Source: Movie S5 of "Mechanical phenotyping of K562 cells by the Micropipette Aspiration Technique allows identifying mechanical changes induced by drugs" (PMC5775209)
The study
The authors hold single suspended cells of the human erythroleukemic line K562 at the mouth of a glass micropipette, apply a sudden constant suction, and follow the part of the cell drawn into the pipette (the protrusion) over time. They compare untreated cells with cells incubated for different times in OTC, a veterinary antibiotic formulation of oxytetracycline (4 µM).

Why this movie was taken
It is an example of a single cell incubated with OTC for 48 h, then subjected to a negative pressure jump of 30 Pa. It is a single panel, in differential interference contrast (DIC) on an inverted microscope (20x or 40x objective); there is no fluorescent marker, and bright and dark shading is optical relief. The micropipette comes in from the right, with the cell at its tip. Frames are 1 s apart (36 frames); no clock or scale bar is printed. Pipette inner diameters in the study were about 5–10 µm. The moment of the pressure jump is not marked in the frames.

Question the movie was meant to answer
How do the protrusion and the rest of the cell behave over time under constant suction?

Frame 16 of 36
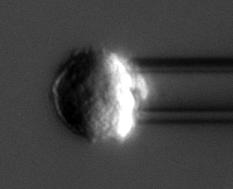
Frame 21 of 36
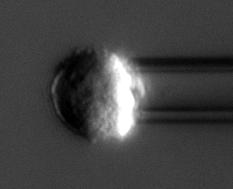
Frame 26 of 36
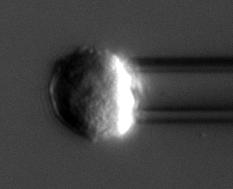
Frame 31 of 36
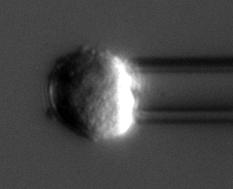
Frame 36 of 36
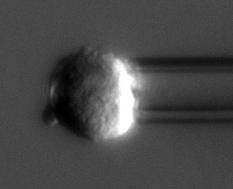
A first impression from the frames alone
A drifting speck seems to speed up toward the pipette mouth, a possible natural tracer of a leak. Frames: a faint speck outside the pipette moves toward the cell, slowly until about frame 26 (roughly 0.15-0.25 bore per second), then by roughly 0.7 bore per second, and is lost near the mouth after frame 28. Inference: flow into a leaking mouth would pull particles this way. The speed-up looks larger than approach to a steady point sink would give, so inflow may have risen when the cap was nearly out. It lies on the side where the cap edge had freed, and the time matches the end of withdrawal and the start of the knob. This bears directly on the unresolved choice between active contraction and lost suction. However, withdrawal began more than 15 s before this apparent speed-up, so a late leak would be a consequence rather than the cause. It is one faint speck, and two different particles or ambient drift are possible.

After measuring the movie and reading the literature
Drifting speck is ambient flow, not pipette leak
A tiny speck really does drift along the outside of the pipette and suddenly move five times faster, but its path skirts the mouth, and specks in another movie stream past a cell that still plugs its pipette and leave on the far side, so stray fluid motion in the chamber explains it better than a leak.

What could not be tested comes first: this movie holds one speck, no bead inside the pipette and no pressure trace, so the cause of its sudden speed-up is unknown.

The speck is real. It enters in frame 22, runs along the lower outside of the pipette and is last seen in frame 28, about ten times above noise. Its steps are 9.7, 7.8, 5.9, 5.7, 30.4 and 27.5 px per frame, that is 0.24 falling to 0.14 and then about 0.7 bore per second. It slows, jumps in one step, then holds. Nothing remains at the old slow position in frame 27, so one particle is likely. Stage, cell motion and an obvious timing gap do not explain the jump.

The leak reading is not supported. The speck moves away from the glass and travels 33-62 degrees off the mouth centre or near rim in its last four steps; the sink needed is neither steady nor steadily rising. Cell and cap do not respond. Vanishing at the mouth is not capture, since its next expected place lies in the cell's bright edge.

The best evidence is S3a, whose protrusion plugs the bore around frames 118-151. One speck (frames 186-193) streams below pipette and cell without turning and exits left, its steps rising from about 22 to 45 px per frame and then falling. Another comes to 48 px from the mouth and then recedes to 104 px. In untreated S1 a speck also drifts toward the cell while the protrusion advances, though its depth is unknown. All 4 tracked passages, in 3 of 6 movies, go leftward. S2, S3b and S4 show none, although inserted specks of similar contrast are recovered 23-25 of 25; so drift is not universal.

Against my reading: the five-fold one-step jump occurs in 1 of 4 passages only, here, and late in the withdrawal, just before the knob darkens. A small added leak is not excluded. I put ambient motion at 85% and a leak at 6%.

The paper passages I read do not mention the speck or a leak. The authors use small objects to zero pressure before the step and attribute retraction to an active mechanism, with immediate retraction in 4 of 21 cells at 48 h. The speck does not decide between contraction and lost suction; most of the withdrawal was over by about frame 21.

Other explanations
1. Late leak into the mouth (about 6%). For: broad direction, timing, sharp jump. Against: Q/4pi at the near rim 76k, 49k, 26k, 20k, 77k, 21k px^3/frame, neither steady nor steadily rising; a steady sink there predicts speed ratios 1.65 then 3.1, radial observed 6.1 then 0.8; implied bore flow 5-18 bore/s (free-space sink, likely an over-estimate). No speck inside the bore (maximum SNR 3.2-6.5; inserted specks recovered 60/60), but no particle does not prove no flow.
2. Two particles (about 4%): one must vanish as another of equal contrast appears in frame 27.
3. Uneven frame interval (about 4%): two successive 5-fold intervals should enlarge cell change in both; not seen. A roughly 2.5-frame rhythm in frame differences exists throughout, unexplained, and does not match the steps.
4. Flow pushed by withdrawal or knob (about 1%): cap tip hardly moves after frame 21.

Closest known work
Nearest opened: PMC5775209 itself. Same: small objects show flow at the mouth. Different: used only to zero the pressure, not during aspiration. PMC4208850 (opened, passages): its abstract reports simulated flow at a micropipette tip for lifting adherent cells; no leak past a held cell in what I read. PMC10225623 (opened, keywords): T-cell aspiration; nothing on leaks or drift in the passages. PMC10626575 (abstract only): trapped particle as a local micropipette-flow probe. Checks found no paper using drifting debris to show a leak. What is left as new: nothing biological.

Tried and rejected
Not possible here: tracer beads, pressure record, a second tracer far from the S5 mouth. Point-sink fits at mouth centre, near and far rim: strength non-monotonic. Time-skip test: no match. Stage and cell registration: negligible. Specks inside the bore with spike-in: none. First linker was too strict and missed the S1 track and most of S3a; a looser linker finds S5, S1 and S3a, with spike-in recovery 23-25/25 at S5-like contrast but only 1-7/25 for dimmer specks in S5, S1, S2 and S3a (25/25 in S3b, 16/25 in S4). S2 has 44% of its field masked. A large defocused object at the top of S3a frames 192-195 also seems to move left but targeted tracking failed, so it is not counted. A 4-frame S3a track at frames 12-15 beside the cell was not followed up.

